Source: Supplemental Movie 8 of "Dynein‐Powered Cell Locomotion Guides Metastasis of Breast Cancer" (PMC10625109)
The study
The authors place human breast cancer cells on gels printed with thin collagen lines, film them, and test what myosin, dynein and microtubules do in cell adhesion, protrusion and migration.

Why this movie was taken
It is part of a genetic test of the dynein-dynactin link. Wild-type MDA-MB-231 cells are mixed with cells over-expressing CC1-GFP, the dynein-binding part of dynactin p150(Glued), reported to compete with dynein-dynactin binding. The mixture is freshly added to the grid; according to the methods and a figure legend, with the myosin II inhibitor blebbistatin (25 µM), though the movie caption does not name the drug. Single panel: transmitted light in grey; bright green marks CC1-GFP cells, faint green lines are the collagen grid (1 µm lanes, 15 µm apart, crossing at 22°) on a rigid gel (55 kPa). Printed clock 00:00 to 08:40 (hour:min), 53 frames, so about 10 min per frame. Scale bar 100 µm.

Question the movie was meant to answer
How do CC1-GFP cells and their unlabelled neighbours compare in adhesion, shape and protrusion after being added to the grid?

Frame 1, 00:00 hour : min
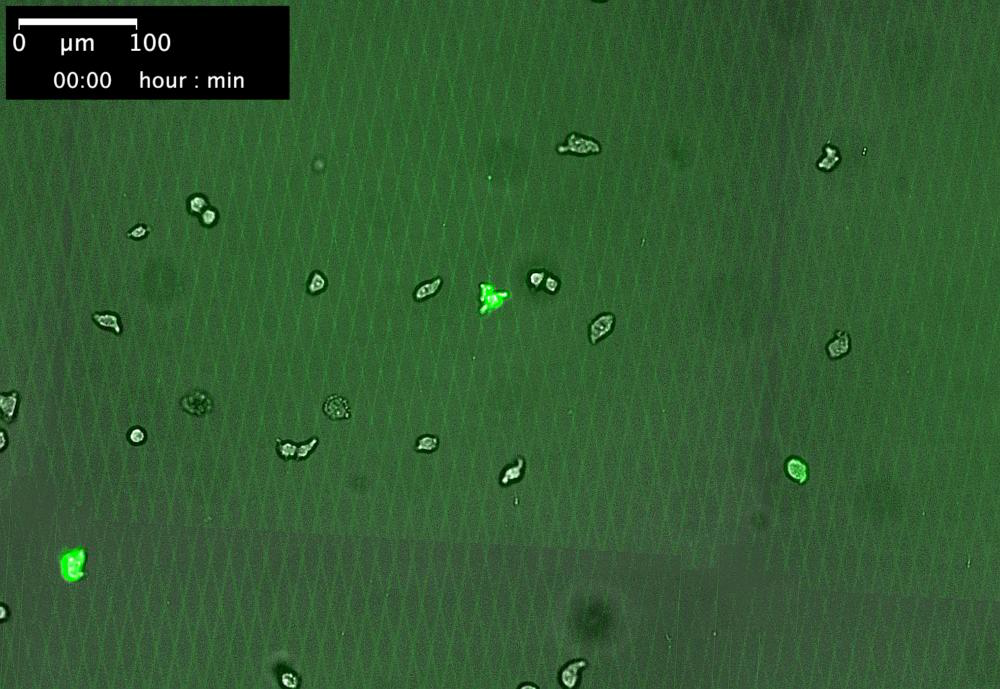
These breast cancer cells have only just reached the grid, and nothing in this first view yet shows that they hold the collagen. MDA-MB-231 cells grip collagen through integrins. Actin pushes protrusions out, while myosin II normally pulls on the adhesions and keeps the cortex tense. With blebbistatin presumably present, that pull should be weak, leaving more of the work to dynein, which in the authors' framework can pull along microtubules. Dynein needs dynactin to work fully. CC1, the dynein-binding piece of p150(Glued), should occupy dynein and uncouple it from dynactin, so GFP-positive cells test that link beside wild-type neighbours on the same 1 µm lanes.

Most wild-type cells are still compact, roughly 15 to 35 µm long. Some are round, others spindle-shaped or carrying a short stub, which could be early attachment or only the shape they had on arrival. Two granular, ragged cells may be poorly attached or dying. Only three CC1-GFP cells are clearly present, and they differ in brightness, probably reflecting different CC1 doses. The central one has several blunt lobes, the dimmer one is a smooth oval, and the third is compact and irregular. At this point the two genotypes overlap in size and shape, so no dynein-dependent difference can be read yet; with three cells, any later contrast will need caution.

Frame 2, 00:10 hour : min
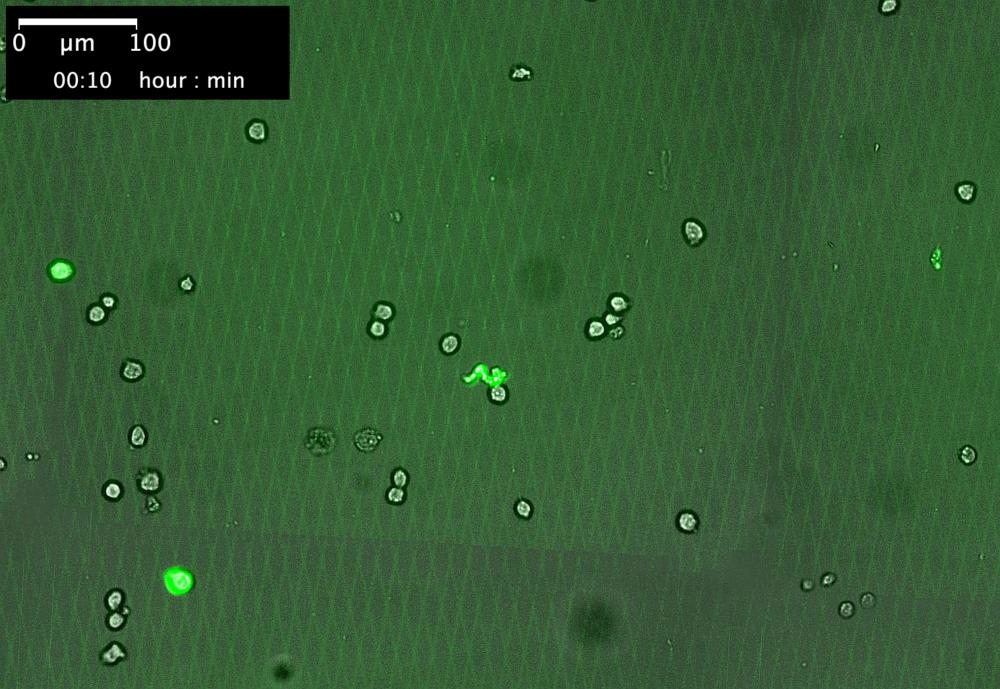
Most of these cells have not yet formed adhesions strong enough to hold them. Across the field, cells of both genotypes now occupy new places, often tens of micrometres from any earlier position, while the grid stays put. That is too far for MDA-MB-231 crawling in 10 min, so fluid flow or settling probably carried them, and some may be new arrivals. The spindle shapes and stubs seen at 00:00 were therefore no sign of firm attachment to collagen.

Nearly all intact wild-type cells are now round and unspread, singly or in small groups. Two CC1-GFP cells are equally round, as expected of suspended cells whose cortex has little adhesion to stretch it. The central CC1-GFP material is a ragged chain of lobes and may be a damaged cell; a speckled GFP-positive body further right looks like a fragment. Because identities cannot be followed across this gap, the rounding is not evidence of retraction or of a dynein-dynactin effect.

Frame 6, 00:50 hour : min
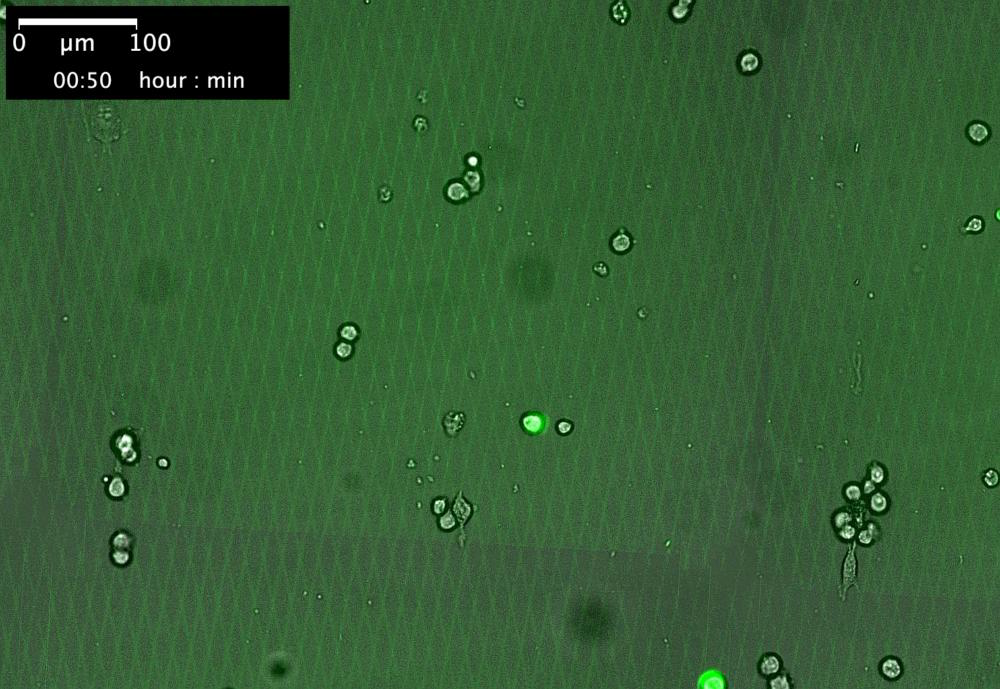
A few wild-type cells are now gaining a hold on the collagen, while most of the population is still afloat. One cell in a trio that has stayed together for 10 min changed from round to a spindle with a thin tail, roughly 45 µm long, along the lanes. Another spindle has anchored at the lower right, and drifting round cells have gathered around it, so attached cells probably snag passing ones. With myosin II presumably inhibited, integrin engagement and actin or microtubule-driven extension may suffice for this first elongation. The hold can fail: a wild-type spindle on the left stretched to about 50 µm, then lost that shape by 00:40 as round cells arrived against it.

Both visible CC1-GFP cells are still round. One probably drifted over 100 µm per 10 min in recent steps, far too fast for crawling. That fits weaker adhesion, but most wild-type cells are round too, so two cells cannot show a dynein-dynactin effect.

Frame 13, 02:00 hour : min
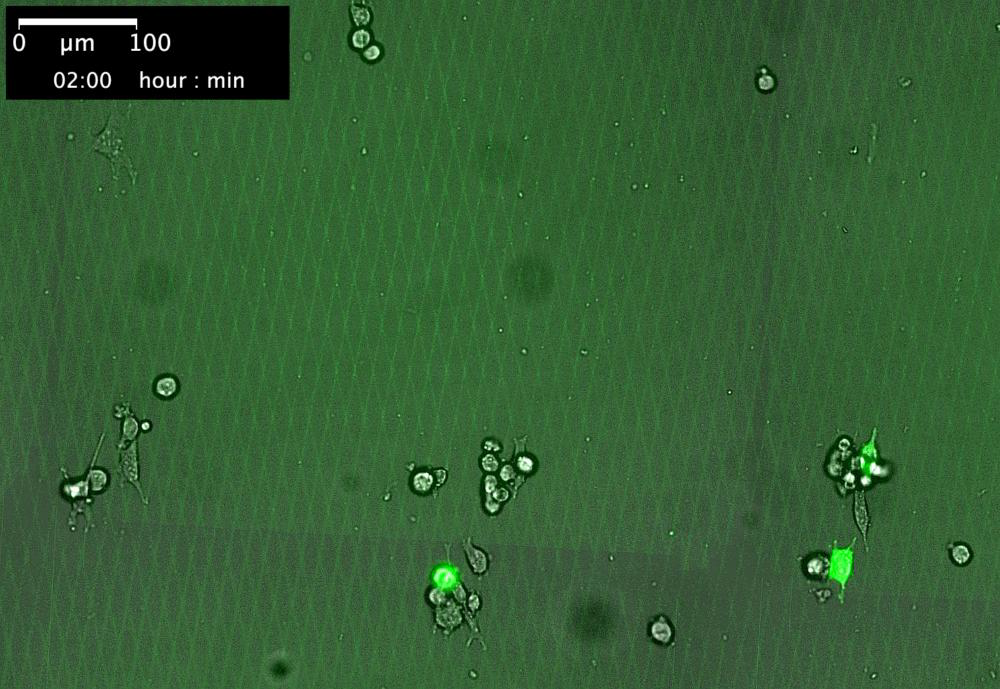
The CC1-GFP cells are now attaching, so disturbing the dynein-dynactin link does not prevent a first hold on collagen. The cell that drifted in docked against the anchored wild-type spindle by 01:00, stayed round until at least 01:20, then became angular by 01:40. It now has a broad, blocky body with short tapered tips, roughly 50 µm end to end. A second CC1-GFP cell drifted into the group above and extended points along the lanes. A third, newly arrived, has docked on a wild-type cluster but remains round. This weakens my hint that their drift meant weaker adhesion.

Actin-driven protrusion, perhaps aided by microtubules, probably suffices for this spreading. The blocky form contrasts with the slender wild-type spindle nearby and could reflect weakened dynein pull along lanes, but early spreading would look similar. Wild-type cells are uneven too: several stretch at the left, while the central spindle reached about 90 µm, then shortened as a drifting chain attached.

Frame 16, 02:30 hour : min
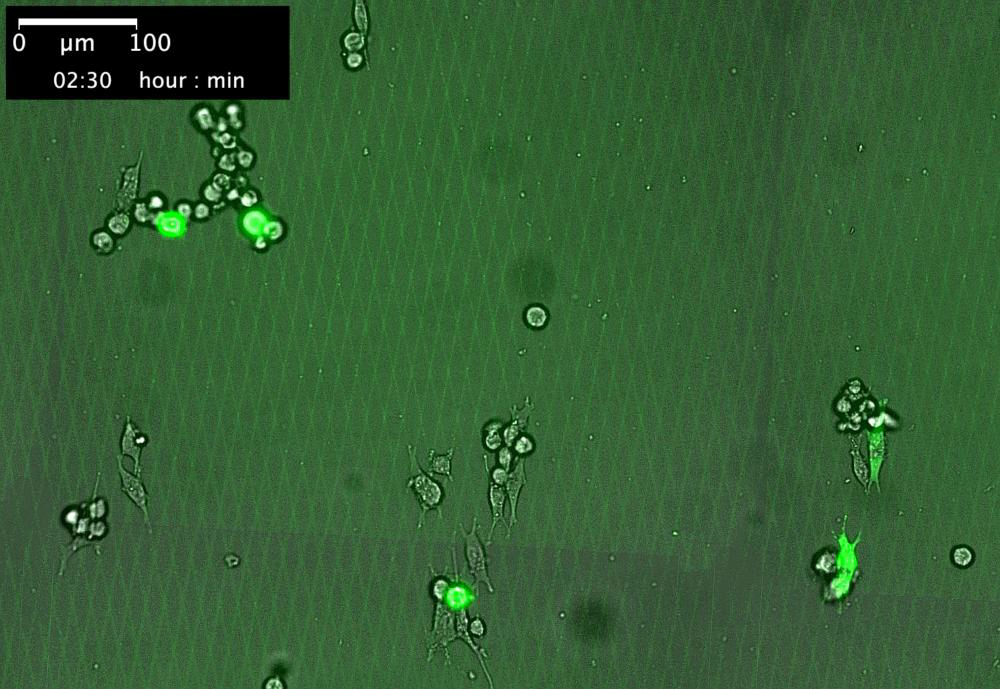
Cells of both genotypes that have reached collagen are now spreading quickly and aligning with the lanes. In the central wild-type pair, the larger cell was round at 02:00, put out thin processes along the lanes by 02:20, and now spans about 65 µm around a flattening body. Cells at the cluster's lower edge have become spindles too.

The blocky CC1-GFP cell has narrowed and lengthened to roughly 80 µm with a forked front, and the other one in the right-hand group has become a spindle about 75 µm long. This weakens my hint that blockiness reflected lost dynein pull; it was probably early spreading. Actin protrusion, perhaps with microtubule support, may drive elongation here. Residual dynein activity is also possible.

The third CC1-GFP cell remains round, possibly because neighbours block its access to collagen. Beside the CC1-GFP spindle, a wild-type cell retracted its tail by nearly 50 µm after 02:20, so rear release still occurs. A raft of round cells, including two CC1-GFP cells, has just drifted in and lodged against a wild-type spindle.

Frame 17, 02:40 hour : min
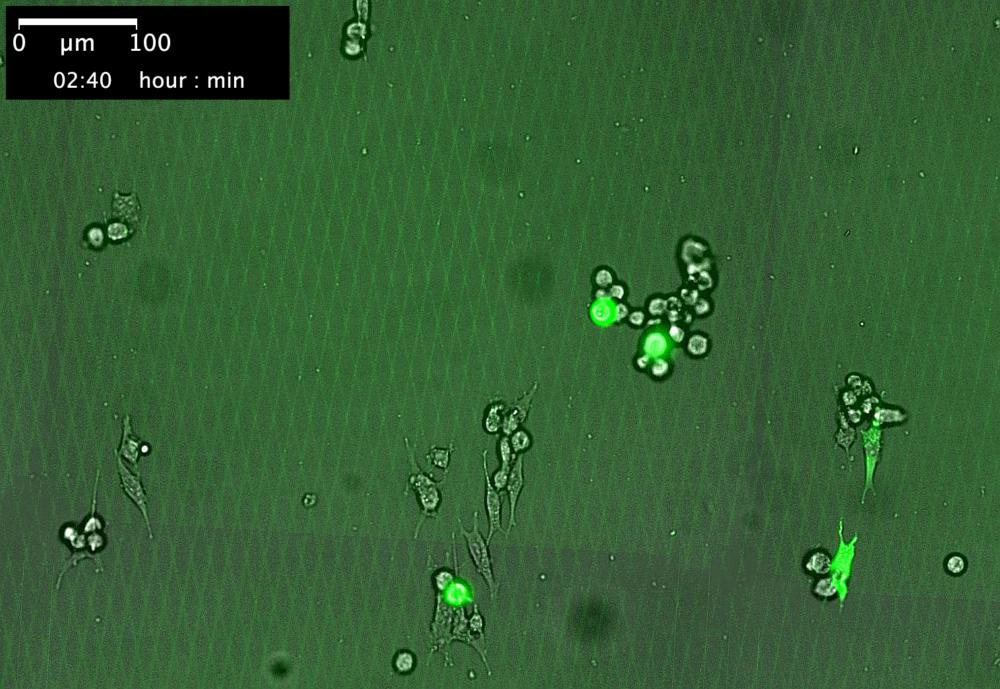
Contact with a cluster is not the same as adhesion to collagen. The raft lodged against the upper-left wild-type spindle has broken free and moved about 350 µm in 10 min, far too fast for crawling. Its two CC1-GFP cells went with their round wild-type neighbours, so they held to one another better than to the lanes, and genotype did not set them apart. The spindle stayed but lost its upper process and shrank from about 50 to 25 µm, probably because the departing raft tugged its adhesions loose.

Cells already on collagen continue to elongate. The larger cell of the central wild-type pair now spans about 85 µm, while the lower-right CC1-GFP cell has slimmed and keeps its fork. The other CC1-GFP spindle has drawn its lower end into a thinner tip, whereas its wild-type neighbour retracted that end by another 30 µm or so. This could hint at slower tail release under CC1, but it is one pair of cells, and the wild-type cell may simply have weaker adhesions.

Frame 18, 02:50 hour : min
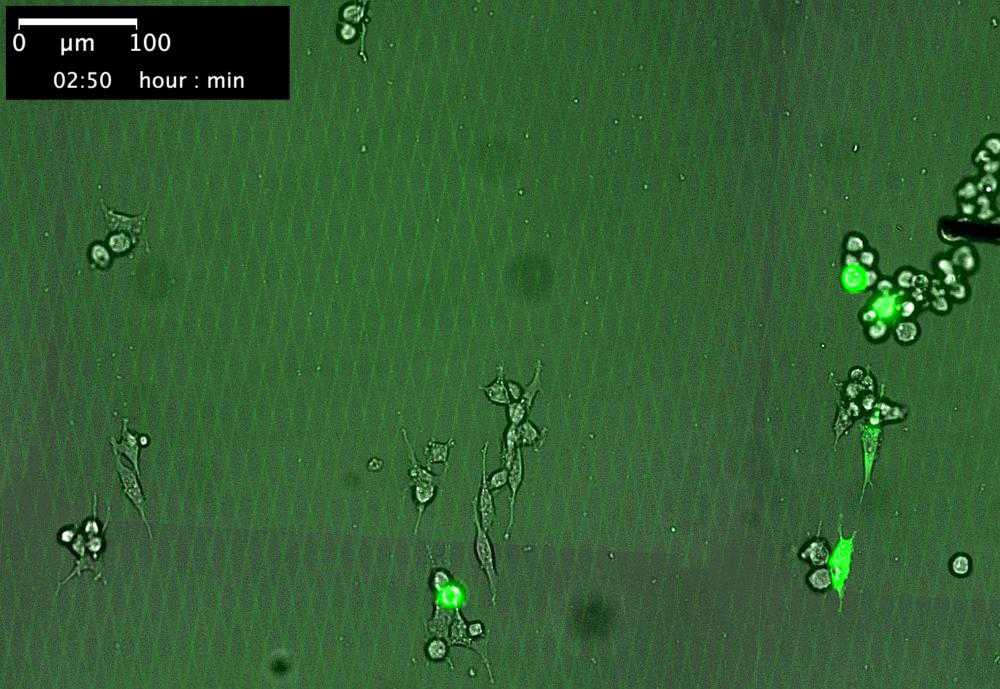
Wild-type cells are recovering and building adhesions to collagen, while floating cells still travel in rafts. The upper-left wild-type cell that lost its process when the raft left has put out two upper points spanning about 35 µm, so the tug did not disable its protrusive machinery. In the central group, several round cells have flattened and become angular, probably as integrins engage collagen and actin pushes their edges outward. A wild-type cell beside the lower-right CC1-GFP cell has begun a thin process.

That CC1-GFP cell keeps its fork and has a fuller body at roughly 80 µm long, and the other CC1-GFP spindle barely changes length. Its wild-type neighbour, which had been retracting quickly, has nearly stopped and now has pointed ends, weakening my hint that CC1 slows tail release.

The raft moved another 200 µm or so and met other round cells. One of its CC1-GFP cells now has an irregular outline, possibly early protrusions or blebs, but this is not evidence of adhesion to collagen.

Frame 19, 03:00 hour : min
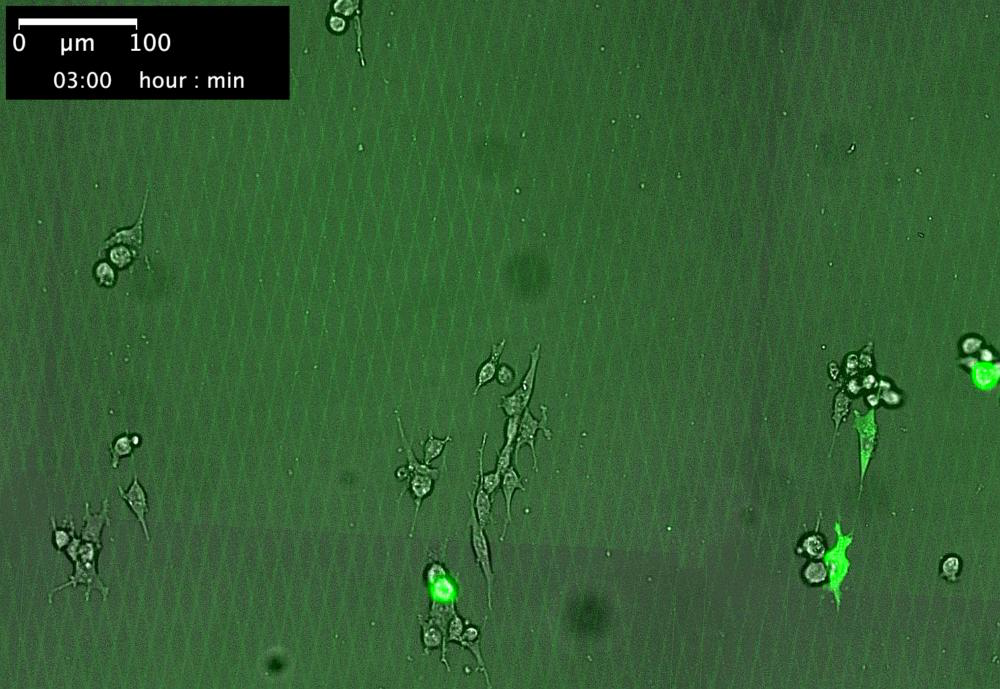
Wild-type cells are testing several directions, keeping some holds on collagen and losing others. The upper-left cell has replaced its two points with one thin process about 45 µm long. Probably one protrusion gained firm integrin adhesions on a lane while the other was withdrawn, a choice that may not need much myosin II pull. In the lower-left cluster, compact cells have flattened and sent out several processes. Just above it, a touching pair has separated: the upper cell rounded up while the lower stayed a spindle, so adhesion is still reversible.

The CC1-GFP spindle remains about 75 µm long, with a broader upper end and a single lower tip; the lower-right cell keeps its fork and has a more jagged edge. Both therefore still remodel their protrusions. The spindle's wild-type neighbour has re-extended a thin tail, further weakening the slow-release idea. The CC1-GFP cell docked on the central cluster is still round, while wild-type cells below it spread. The raft has reached the field edge, with only one of its CC1-GFP cells still in view.

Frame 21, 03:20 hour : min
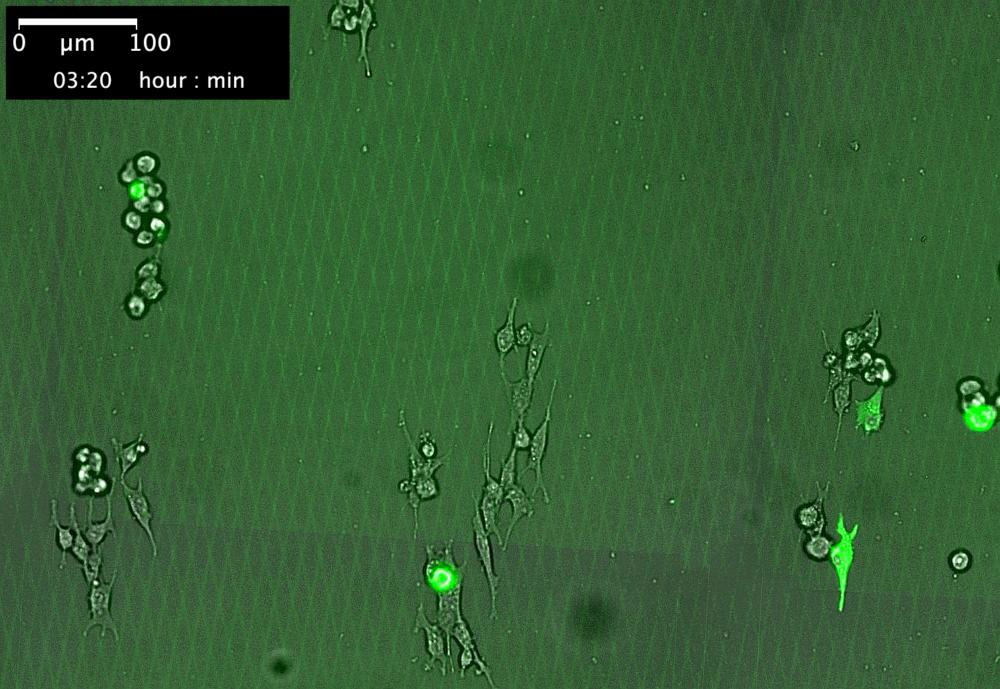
Cells with disturbed dynein-dynactin can still release a tail quickly. The CC1-GFP spindle kept its long lower tip until 03:10, then lost it within 10 min, shortening from about 90 to 40 µm as its body drew up toward the wild-type cluster. The sudden collapse suggests that tip adhesions gave way, with elastic recoil, residual dynein or incomplete myosin inhibition taking up the slack. This drops my slow-release hint. The lower-right CC1-GFP cell instead keeps a two-pronged front and has drawn its other end into a slender tail, still about 80 µm overall.

Wild-type cells lengthen along the lanes in the central chain and lower-left cluster. Those beneath the docked CC1-GFP cell also spread, while it stays round, possibly because it sits on them rather than on collagen.

New rafts of round cells arrive at the left, one carrying GFP-positive material; where it lodged, the upper-left wild-type process is no longer visible, lost or hidden. The earlier right-hand raft lingers at the field edge, so even cells that have been afloat for 50 min can come to rest.

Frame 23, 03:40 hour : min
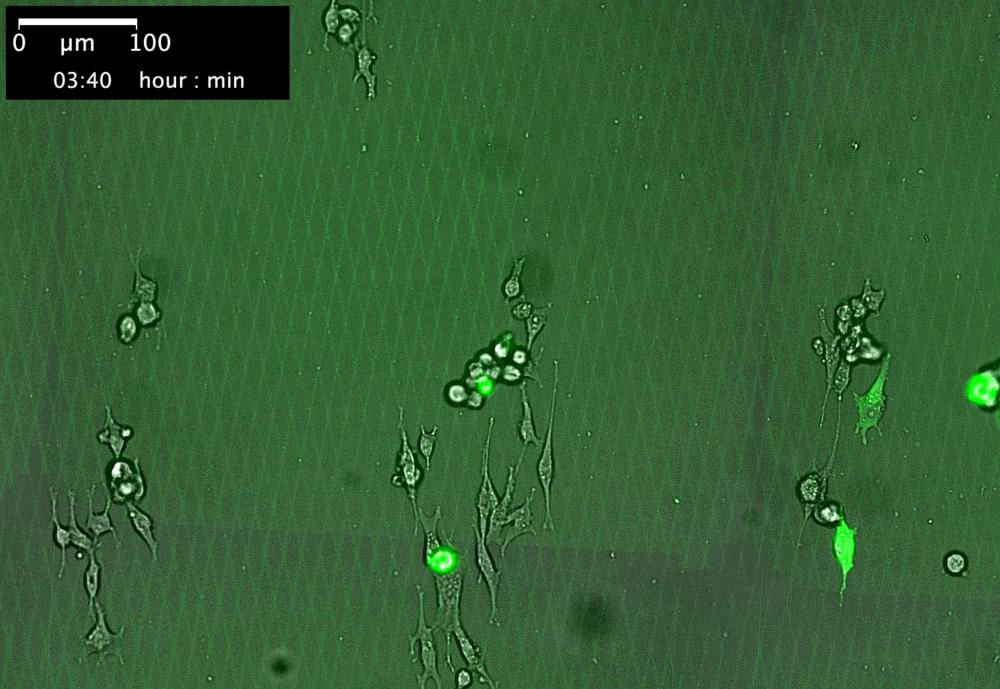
The spreading CC1-GFP cells still remodel and re-extend, so uncoupling dynein from dynactin has not frozen protrusion. The CC1-GFP spindle that collapsed to about 40 µm now spans roughly 75 µm, mostly through a tapering process running up a lane, though part of it may have been hidden under the cluster at 03:20. Short spikes ring its lower end. The lower-right cell resolved its fork into one tip by 03:30, then shortened that end against a round wild-type cell; its tail thinned.

Wild-type cells reach further: one central spindle stretched from about 100 to 140 µm, and a neighbour's thin tail advanced until it met a process from the cell below. This could reflect intact dynein-dynactin pull along lanes, but adhesion time differs and only two CC1-GFP cells have spread.

The left raft with GFP-positive cells moved about 250 µm by 03:30, then lodged in the central chain. The upper-left wild-type cell's process is visible again, so it was probably hidden or quickly regrown.

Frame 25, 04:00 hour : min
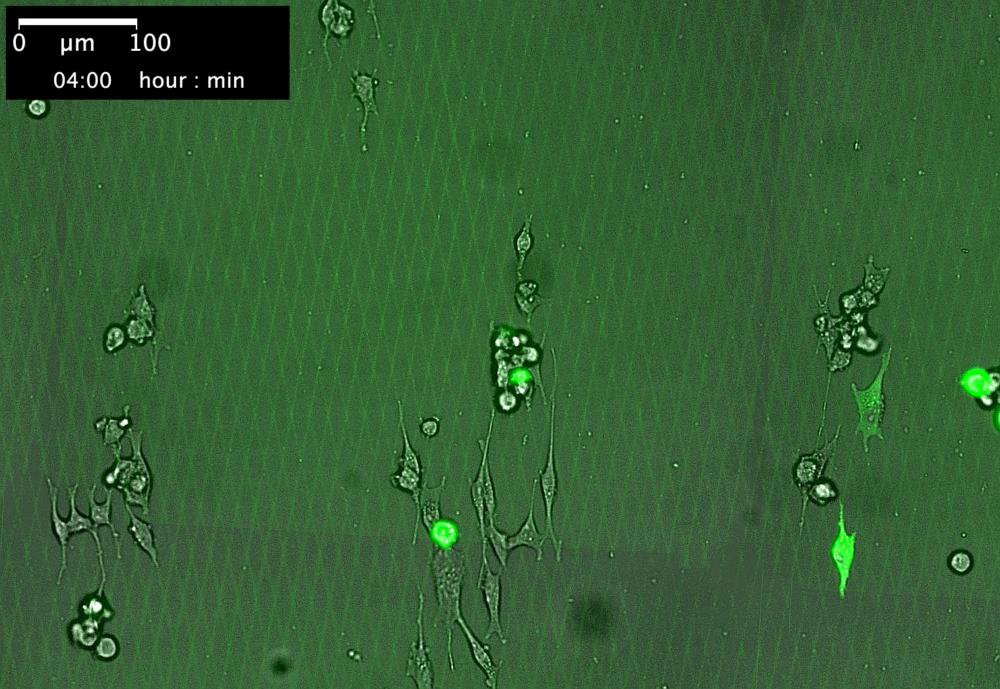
Both genotypes keep trading one hold for another, and wild-type cells still reach furthest. The long central wild-type spindle grew from about 140 to 150, then 175 µm, mainly at its lower end. Sustained protrusion on firm adhesions, probably microtubule-supported, would do this under weak myosin II pull. Nearby, a small wild-type spindle rounded up, so strength of hold varies within one genotype.

The lower-right CC1-GFP cell came away from the round neighbour and replaced its blunted end with a thin process, becoming a two-ended spindle about 80 µm long. The other CC1-GFP cell lengthened slightly, to about 90 µm, and grew a side point. CC1 therefore still permits polarised extension; the shorter reach could reflect weaker dynein pull, but this remains two cells.

The docked CC1-GFP cell shifted about 25 µm while staying round, probably carried by the wild-type cells beneath. The central raft swung into line with the chain and compacted, so it remains tethered there. Another raft landed on the lower-left spindles, hiding or dislodging them.

